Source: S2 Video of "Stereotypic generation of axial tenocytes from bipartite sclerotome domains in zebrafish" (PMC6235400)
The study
The authors follow cells of the sclerotome, a part of the somite known to form the axial skeleton, in living zebrafish embryos, and test what Hedgehog signalling does in their development.

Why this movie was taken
It is the drug-treated half of a pair; the other movie shows an embryo in DMSO, the control solvent. Embryos were injected with Kaede mRNA at the one-cell stage. Kaede is a green fluorescent protein that turns permanently red under 405 nm light. At 18 hpf (hours post fertilization) a small ventral region of one newly formed somite (17 or 18), containing the presumptive ventral sclerotome, was converted to red. The laser also labels a small patch of skin and, weakly, some deeper tissue. From 22 hpf the embryo was in cyclopamine, a Hedgehog pathway inhibitor, anaesthetised in agarose, and filmed by confocal for 20 h (22 to 42 hpf). Single panel: red is converted Kaede, grey is bright field. No clock is printed. Scale bar 50 µm.

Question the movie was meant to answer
What do the red-labelled cells do over time, in position, number and shape, when Hedgehog signalling is inhibited?

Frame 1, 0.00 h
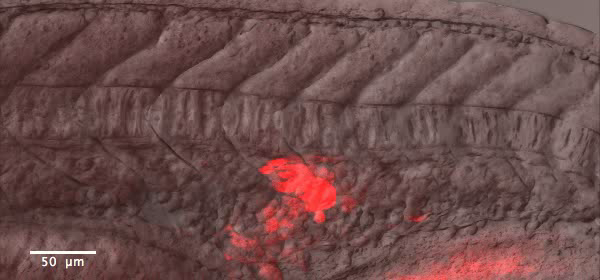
The ventral part of a zebrafish trunk somite is about to show where its sclerotome cells go when they cannot respond to Hedgehog. Each somite is mostly myotome, future muscle, with a small ventral sclerotome compartment. In other zebrafish work, sclerotome cells leave the somite, migrate dorsally between myotome and midline, and surround the notochord and neural tube as connective tissue and skeletal progenitors. The notochord and floor plate secrete Sonic hedgehog. Cyclopamine blocks Smoothened, the transducer of that signal, so the movie tests whether migration, expansion or cell shape requires the pathway after somites have formed.

At 22 hpf the trunk is well patterned: chevron somite boundaries are already in place, and the notochord cells span the rod as tall, probably vacuolating profiles. Converted Kaede marks a compact block of cells just below the notochord in one somite. Its streaked anterior-dorsal edge, drawn out along the body axis, probably includes elongating muscle fibres, so not every labelled cell is sclerotome. Rounder, dimmer cells lie ventrally; some may be sclerotome, others the deeper tissue or skin labelled by the laser, as is probably the diffuse signal over the yolk extension. No labelled cell is evident beside or above the notochord. Drug exposure is only beginning, so this is the baseline.

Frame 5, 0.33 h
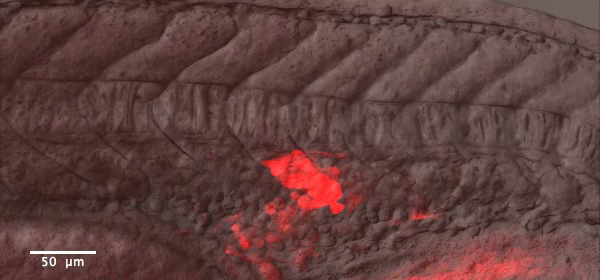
The labelled ventral sclerotome region is active at its margins but has not yet begun dorsal migration. At its ventral edge, a rounded cell that hung below the block is taken up into a broader lobe, and by 0.33 h a rounded projection stands out further posteriorly. This is probably one cell crawling along the edge, though overlapping neighbours could be changing shape instead. The dark gaps in the anterior-dorsal part partly close and a small rounded bulge appears at its dorsal apex, probably from cells repacking. The bulge stops below the notochord.

The block's dorsal-posterior edge follows the somite boundary, so most labelled cells still appear confined to their segment. The faint thread beneath the notochord crosses that line and is probably deeper midline tissue. The dim ventral cells shift and fade unevenly, perhaps by moving through the focal volume. After only twenty minutes of filming, none of this can be assigned to Hedgehog inhibition.

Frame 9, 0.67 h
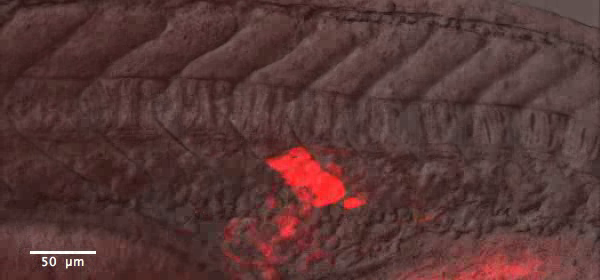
One labelled cell leaves the ventral-posterior corner of the block, the first clear separation from it in this movie. The rounded projection seen at 0.33 h lengthens along the body axis, its connection narrows by 0.59 h, and by 0.67 h a visible gap separates it from the block. Its move of about 14 µm in 20 min, posterior and slightly dorsal, supports the earlier reading of a crawling cell. It is probably a mesenchymal cell pulling itself forward on protrusions after loosening its contacts, though a passing macrophage carrying Kaede cannot be excluded. It has not headed for the notochord.

The main block keeps its position below the notochord. The lobe on its ventral-anterior edge breaks up into dimmer, rounded profiles, through loosening or a shift in depth. More ventrally, labelled material now outlines dark, rounded spaces, probably thin cells lying around unlabelled neighbours.

Motility therefore persists early in cyclopamine, which does not yet test longer-term dependence on Hedgehog.

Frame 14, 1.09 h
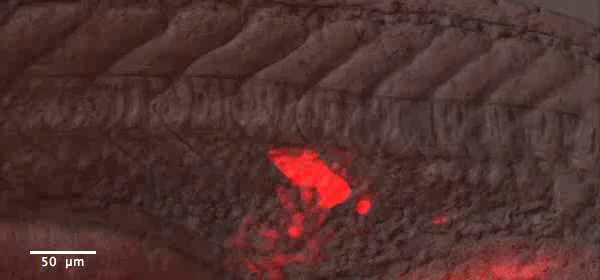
The detached cell stops travelling and rounds up. From 0.67 to 0.84 h it moves about 8 µm further posteriorly, clearing a wider gap, then its elongated body becomes compact and it stays roughly in place to 1.09 h. A crawling cell would probably do this after retracting its protrusions, but rounding before division or death is also possible. Some of its shift may be passive: a dim labelled spot further posterior moves the same way over the same period, as if growing ventral tissue carried both.

The main block remains a cohesive group. Its ventral-posterior end draws into a blunt point, while its dorsal bulge flattens and a dim streak runs along its dorsal margin beneath the notochord. That streak is probably an elongating muscle fibre, though focus also shifts. The bulge therefore was not the start of dorsal migration. Ventrally, the ring-like outlines break into separate rounded and streaked profiles, consistent with continuing rearrangement. No labelled cell has clearly reached the notochord's flank, but it is too early to blame cyclopamine.

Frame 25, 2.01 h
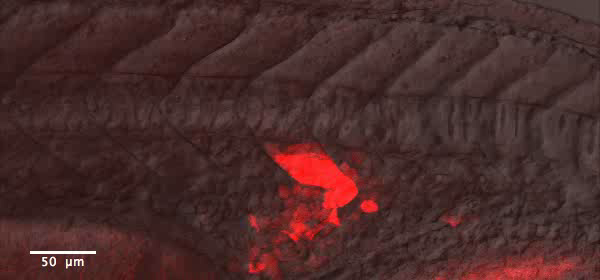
Labelled cells at the block's ventral-posterior tip become mesenchymal in shape. By 1.42 h a triangular body hangs from the tip by a narrow neck, beside a slender, spindle-shaped profile that points ventrally and anteriorly. The neck persists to 2.01 h, so this is probably a cell extending along its neighbours while still attached, not a completed departure. The previously detached cell stays single, draws out a posterior point by 1.67–1.84 h, then becomes oval again with little net travel. That makes imminent division or death less likely and favours a pausing, protrusive cell.

The main block now fills much of the somite's length, with straight edges along both oblique boundaries and a dim strip just under the notochord. This strengthens the view that much of it is myotome, probably fibres elongating between boundaries. Ventrally, profiles become more streaked and branched, though sharper focus at 2.01 h exaggerates this. Still no labelled cell is evident beside the notochord.

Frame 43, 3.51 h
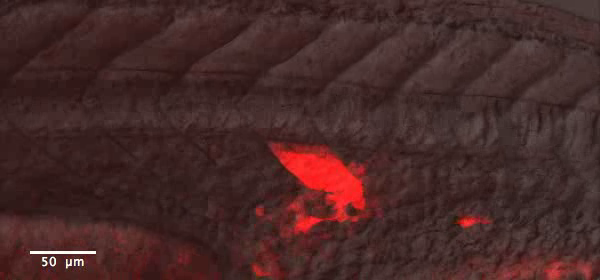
The ventral cells form a strand linked to the block, and the detached cell comes back to it. That cell rounds up by 2.51 h, drifts about 9 µm anteriorly, and touches the block's tip by 3.01–3.26 h. By 3.51 h it has merged with the outline of the block's posterior corner, so it has probably re-established contact with the cells it left. A dark, rounded gap lies between it and the tip from about 3 h and is now nearly ringed by label; it is probably an unlabelled neighbour or a space, not the returned cell itself. The spindle-shaped process breaks visually at 2.51 h, but by 3.01 h it again joins the tip to a brighter ventral-anterior cell, as contacting mesenchymal cells would. Nearby rounded profiles line up, then thin out, probably by dispersing or changing depth.

The distant posterior spot brightens into a spindle-shaped cell and moves about 15 µm further posteriorly. Its course now opposes the detached cell's, so shared tissue growth cannot explain both movements here.

The block stays cohesive, and no labelled cell is visible beside the notochord. Cells remain motile in cyclopamine, but none has moved dorsally yet.

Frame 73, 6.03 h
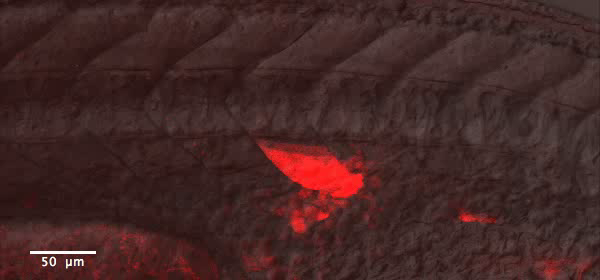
Mesenchymal cells at the block's ventral-posterior tip now peel away and gather with the labelled cells beneath it, so local rearrangement continues while dorsal migration remains unseen. The strand to the ventral-anterior cell thins at 3.93 h and breaks by 4.35 h. A small lobed group then loosens from the tip at 4.77–5.19 h and shifts anteriorly, crowding beside that cell by 6.03 h. Loss of contacts followed by crawling would explain this, though hidden cells changing depth could contribute.

The block's ventral outline becomes smooth and its tapered anterior-dorsal end extends about 7 µm relative to its posterior end, consistent with elongating muscle fibres; neighbouring somites shift anteriorly too, so some of this is probably trunk growth or drift. The distant spindle-shaped cell stops travelling but stays elongated.

Dim, rounded profiles at the block's dorsal-posterior edge become slightly more spread, making them possible sclerotome cells, but they remain below the notochord. Without the control, this cannot yet be called a Hedgehog-dependent failure.

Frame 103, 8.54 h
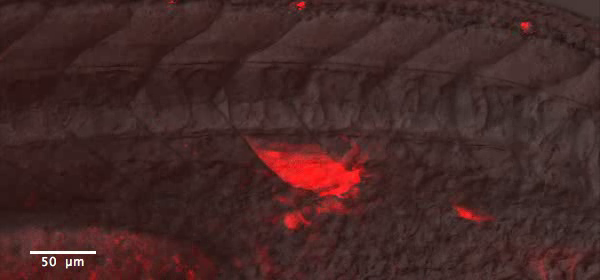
The possible sclerotome cells at the block's dorsal-posterior edge now reach dorsally, the first plausible start of migration toward the notochord in this movie. Their rounded profiles become branched and upright, and by 8.54 h a dim process extends about 10 µm further dorsally, to the notochord's ventral border. They are probably crawling on protrusions in cyclopamine, but none clearly lies beside the notochord.

Cells at the posterior tip put out fine processes from 6.86 h. Ventrally, an elongated cell partly separates from the block by 7.70–8.12 h, then lies close against it again. The group below thins, while its rounded ventral-anterior cell stays put with a slender process beside it.

The block lengthens by only about 4–8 µm, its anterior end moving while its posterior end holds position. It shows lengthwise striations, supporting elongating muscle fibres, although the trunk also drifts anteriorly. Notochord cell outlines enlarge, probably as vacuoles inflate.

Bright cells appear along the dorsal margin, one moving about 30 µm posteriorly. They are probably neural-crest pigment cells that autofluoresce or macrophages, not sclerotome.

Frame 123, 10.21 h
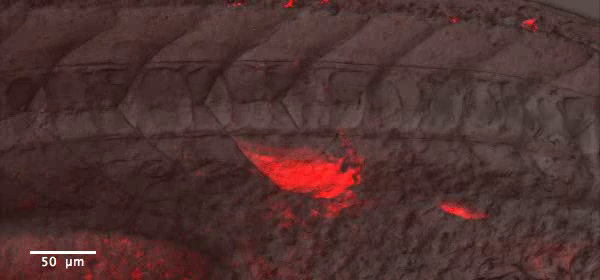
The possible sclerotome cells at the block's dorsal-posterior edge keep a toehold at the notochord but hardly advance. Their upright process becomes a chain of dim, branched profiles, with a small labelled spot at or just over the notochord's ventral border from about 9.4 h to 10.21 h, reaching no more than about 6 µm above it. Below it, labelled cells separate around dark gaps, as loosely connected mesenchyme would. These cells can probably still extend protrusions in cyclopamine, but no labelled cell body has clearly climbed the notochord's side.

The rounded ventral-anterior cell stays compact until 9.62 h, becomes irregular by 9.96 h, and is replaced by dim patches from 10.04 to 10.21 h. Tiny dots over the notochord appear at the same moment, so a small depth change may contribute. It may have died and fragmented, or spread or left the focal volume; the loss is too recent to decide.

In the block, an anterior-dorsal spot draws out into a streak, consistent with an elongating fibre. The anterior tip shifts about 7 µm with the somite boundaries while the posterior end stays put, so trunk drift alone does not explain the lengthening. The distant spindle-shaped cell moves anteriorly by a similar amount, probably passively.

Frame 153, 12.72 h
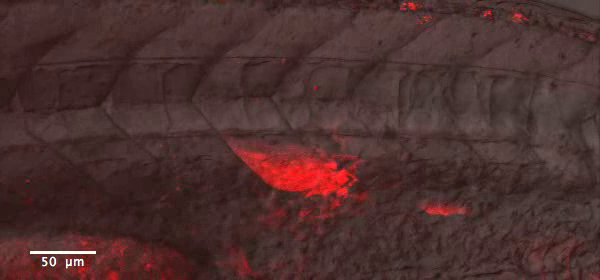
The possible sclerotome cells keep loosening from the block but still do not climb, so protrusion in cyclopamine is not becoming net dorsal migration. The dim upright process persists at the notochord's ventral border, shifting with the trunk and gaining no clear height. Below it, the block's posterior edge separates into angular profiles around dark gaps, and by 12.30–12.72 h fine processes point posteriorly along the body axis. Mesenchymal cells probing their neighbours would look like this. Tiny labelled dots over the notochord are too small to be cell bodies and drift with the trunk; they may be debris.

Ventrally, a lobe extends posteriorly until about 11.46 h, then dims. The compact ventral-anterior cell does not reappear, favouring lasting death, spreading or departure over a brief focus change.

The block hardly lengthens, suggesting slower fibre elongation, although its lengthwise striations remain. The distant cell swells into a lobed shape, then thins; its anterior shift of about 14 µm broadly matches the adjacent notochord, so it is probably passive.

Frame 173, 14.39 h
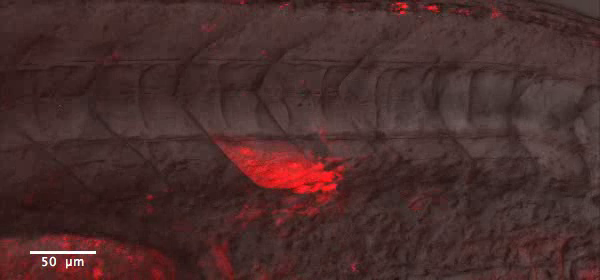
The possible sclerotome cells remain stalled below the notochord, and their remodelling is now mostly local. The upright process keeps its small labelled spot at the notochord's ventral border without gaining height. At the block's posterior edge, the hooked and angular tips persist to about 14.14 h, then shorten into blunter fingers lying along the body axis. These cells are probably extending and retracting protrusions without net travel, although the edges of muscle fibres may contribute.

The block's anterior and posterior ends both shift anteriorly by about 11 µm, so this is trunk drift, not further lengthening. Clearer oblique striations support a myotome whose fibres already span the segment.

Ventrally, scattered profiles become a loose, streaked group below the block, as elongated mesenchymal cells would. The distant cell is lobed at 13.31 h, dims, partly recovers at 14.14 h, then leaves only a faint outline. That recovery favours movement through the focal volume over death.

Cell shape therefore still changes in cyclopamine, but no labelled cell body clearly climbs beside the notochord; the control is needed to blame lost Hedgehog signalling.

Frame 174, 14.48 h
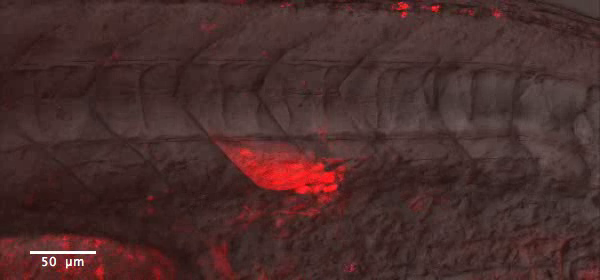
The labelled cells hold their arrangement over these five minutes, so the possible sclerotome cells are still stalled beneath the notochord. The small spot at the notochord's ventral border dims slightly without gaining height, a change too small to call retraction. In the ventral group, a thin streak along the body axis looks more continuous, perhaps an elongated cell coming into focus.

At the block's posterior edge, the bright, blunt fingers keep their positions and end abruptly in near-parallel rows, while small, dim, irregular profiles lie just beyond them. This favours muscle fibre ends near the segment boundary, with the dim profiles as loose mesenchyme around them. My earlier reading of the fingers as mainly mesenchymal protrusions now looks less likely, although a single short interval cannot settle it.

No labelled cell body appears beside the notochord. This interval is too short to add to the case for a cyclopamine effect.

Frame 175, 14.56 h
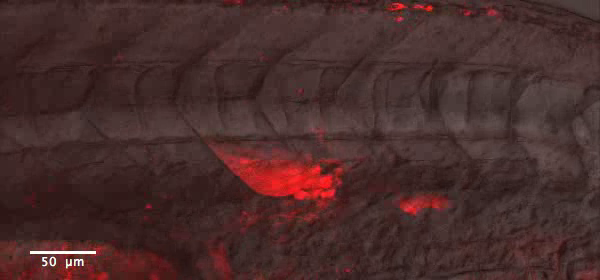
The distant labelled cell has survived: it returns within five minutes as a bright, lobed patch about 35–40 µm long, almost exactly where only a faint outline remained. Converted Kaede is not replenished, so this cell has most likely re-entered the imaged volume. The notochord outlines, yolk edge and block outline also shift together here, so a small embryo movement or refocus probably exposed it, rather than fast crawling. This strengthens the earlier preference for a depth change over death. Its breadth suggests a flattened cell, or a few, and the labelled skin patch is now a serious alternative to a migrating sclerotome cell.

The possible sclerotome cells make no progress: the small spot stays at the notochord's ventral border, and no cell body appears beside the notochord. The blunt fibre ends at the block's posterior edge keep their arrangement, while the ventral streaks dim slightly, within what the same depth change could produce. Nothing here bears on cyclopamine's effect.

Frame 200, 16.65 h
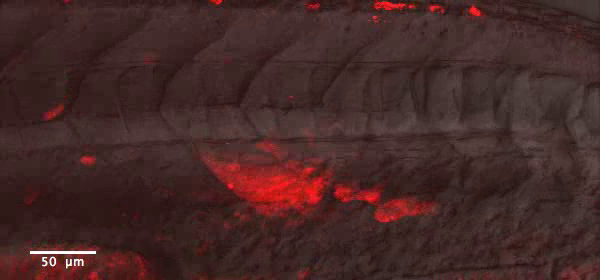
A labelled body emerges between the distant patch and the block, while the possible sclerotome cells still do not climb. The slim body appears anterior to the lobed patch by 15.23 h, as the patch also enlarges and brightens, separates by about 15.8–16 h, and becomes two lobes joined by a narrow waist. Its gap from the block closes from about 18 µm at 15.4 h to 5 µm. Its front advances about 12 µm more than trunk drift explains, but its rear mostly moves with the tissue, so it lengthens instead of crawling as a whole. It may be a cell extending a process, a pair of cells, or a tilted superficial cell entering the imaged volume.

Two similar bright bodies appear over anterior segments by 15.23 h, far from the converted region, suggesting macrophages, neural-crest pigment cells or labelled skin. They look motile between 16.32 and 16.65 h, but both shift ventrally together by about 20 µm and the whole trunk jolts at the end, so much of this is embryo movement. The lobed patch could share their origin, and skin remains likely for it.

The old spot at the notochord's ventral border dims but stays in place. From about 16.4 h a dim profile appears anterior to it, possibly a new dorsal extension, but the fibre ends also blur, so a depth change may have exposed it.

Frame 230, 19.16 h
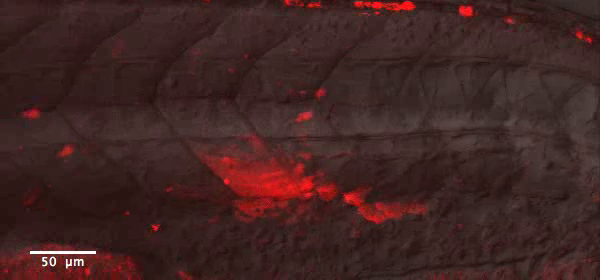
Labelled material now lies beside the notochord, the best candidate yet for dorsal migration in cyclopamine. Above the block's posterior edge, a faint upright process persists at the notochord's ventral border, then by 18.74 h reaches into its lower half. At 19.16 h a compact, brighter body sits near its tip, about 16 µm above that border, and a second lies higher, along the next somite boundary. The lower could be a sclerotome cell pulling its body along its process. Yet both appear bright within 25 minutes, and resemble the bodies over anterior segments, so macrophages or neural-crest pigment cells remain equally plausible.

The more anterior dim profile fades and returns together with the ventral group, so the dorsal extension I suggested at 16.65 h was probably a depth change.

The two-lobed posterior body dims, then brightens; its waist is lost by 18.74 h, and its anterior lobe now abuts the block. Two neighbouring cells separating, a late division, or one thin cell partly out of focus could explain this.

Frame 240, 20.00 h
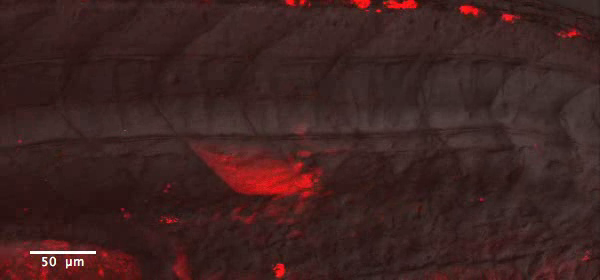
The possible sclerotome cells end the movie stalled at the notochord's ventral border, so in cyclopamine they still protrude and loosen but climb very little. A dim profile persists just above that border, reaching about 8 µm, with an oval profile below it and a thin process running posteriorly beneath the notochord.

The two bright bodies beside the notochord vanish by 19.33 h while this profile stays, so my 19.16 h candidate for dorsal migration was probably wrong. The lobed posterior cells then fade in turn, largely gone by 19.75 h, as do the anterior bodies, while the block's fibre striations stay clear. The imaged volume has probably moved medially, leaving superficial cells behind. That favours skin for the lobed patch and its forward extension. The persisting dim cells probably lie medial to it, where sclerotome is expected.

Most label thus remains in a segment-spanning myotome block with sparse mesenchyme. In the paired DMSO embryo, labelled cells had instead reached the notochord's dorsal border by about 3 h, and branched cells still span its height at 20 h. The contrast fits a Hedgehog requirement for dorsal migration, although it rests on one embryo of each kind.

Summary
In zebrafish, sclerotome cells leave the ventral somite and migrate dorsally between myotome and midline, around notochord and neural tube. Cyclopamine blocks Smoothened, which transduces Hedgehog signals from notochord and floor plate. Here converted Kaede started as a compact block below the notochord, with scattered ventral cells (0 h). Cells remained motile early: one detached by 0.67 h, travelled posteriorly, paused, and rejoined the block by about 3.3–3.5 h. Ventral cells formed strands, separated and regrouped until about 6 h, then thinned out. Most of the block came to span its segment by 10 h, with lengthwise striations and blunt ends visible by 14.5 h, so it is probably differentiating muscle. From about 8.5 h, dim, branched, possible sclerotome cells reached the notochord's ventral border, but rose only about 6–8 µm above it by 20 h. In the paired DMSO embryo, labelled cells were about 18 µm above that border by 1.6 h and at the notochord's dorsal border by about 3 h. Bright bodies beside the notochord at 19.16 h in cyclopamine had vanished by 19.33 h and were probably other cells. Meanwhile the notochord cells enlarged, probably by vacuole inflation.

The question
Largely, for this one pair of embryos. In position, the likely sclerotome cells stay mainly below the notochord in cyclopamine; in DMSO, equivalent cells at the block's dorsal-posterior edge climb it within hours. At 20 h, label above the notochord's ventral border covers about 50 µm² here, against at least 790 µm² in DMSO. In shape, cells still change from rounded to streaked and branched (0.00 versus 2.01 and 10.21 h), so protrusion persists, but they do not form the branched network that spans the DMSO notochord. In number, I saw no clear increase and discrete ventral cells become sparser, but overlap, depth changes and Kaede dilution prevent counting. The label also includes muscle and probably skin. The pair supports Hedgehog being needed for dorsal migration; a single embryo per condition cannot establish it or separate migration from later expansion. Other zebrafish work agrees that Hedgehog is dispensable for sclerotome induction but required for migration toward the notochord [PMC12425304].

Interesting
1. Labelled muscle appears to elongate and take on a lengthwise fibre pattern in cyclopamine (2–14.5 h), as the block also does in DMSO. Late Hedgehog signalling may be dispensable for this step, although notochord Hedgehog promotes differentiation of slow and some medial fast muscle [PMC6185967]. I am moderately sure these are fibres; myosin staining, a membrane marker and more siblings would test this, with *ptch2* expression confirming the block.

2. Possible sclerotome cells keep a process at the notochord's ventral border for over ten hours without clearly climbing. Contact and protrusion may be separable from sustained migration, and lost guidance is a good candidate: the attractant gene *pdgfab* in medial somite needs Hedgehog, and its loss impairs migration toward the notochord [PMC12425304]. Nothing in this movie reports Pdgf. My confidence is low to moderate. A sclerotome reporter, 3D tracking and local Pdgfab supply during late cyclopamine treatment would test it.

3. Bright cells appear along the dorsal margin, far from the converted region, by 8.54 h and persist to 20 h. Similar cells move along the dorsal margin in DMSO from about 6 h, so they are not evidence of a cyclopamine effect. They are probably macrophages carrying label or autofluorescent pigment cells; I am unsure which. Imaging unconverted siblings, with *mpeg1* and pigment-cell reporters, would decide.

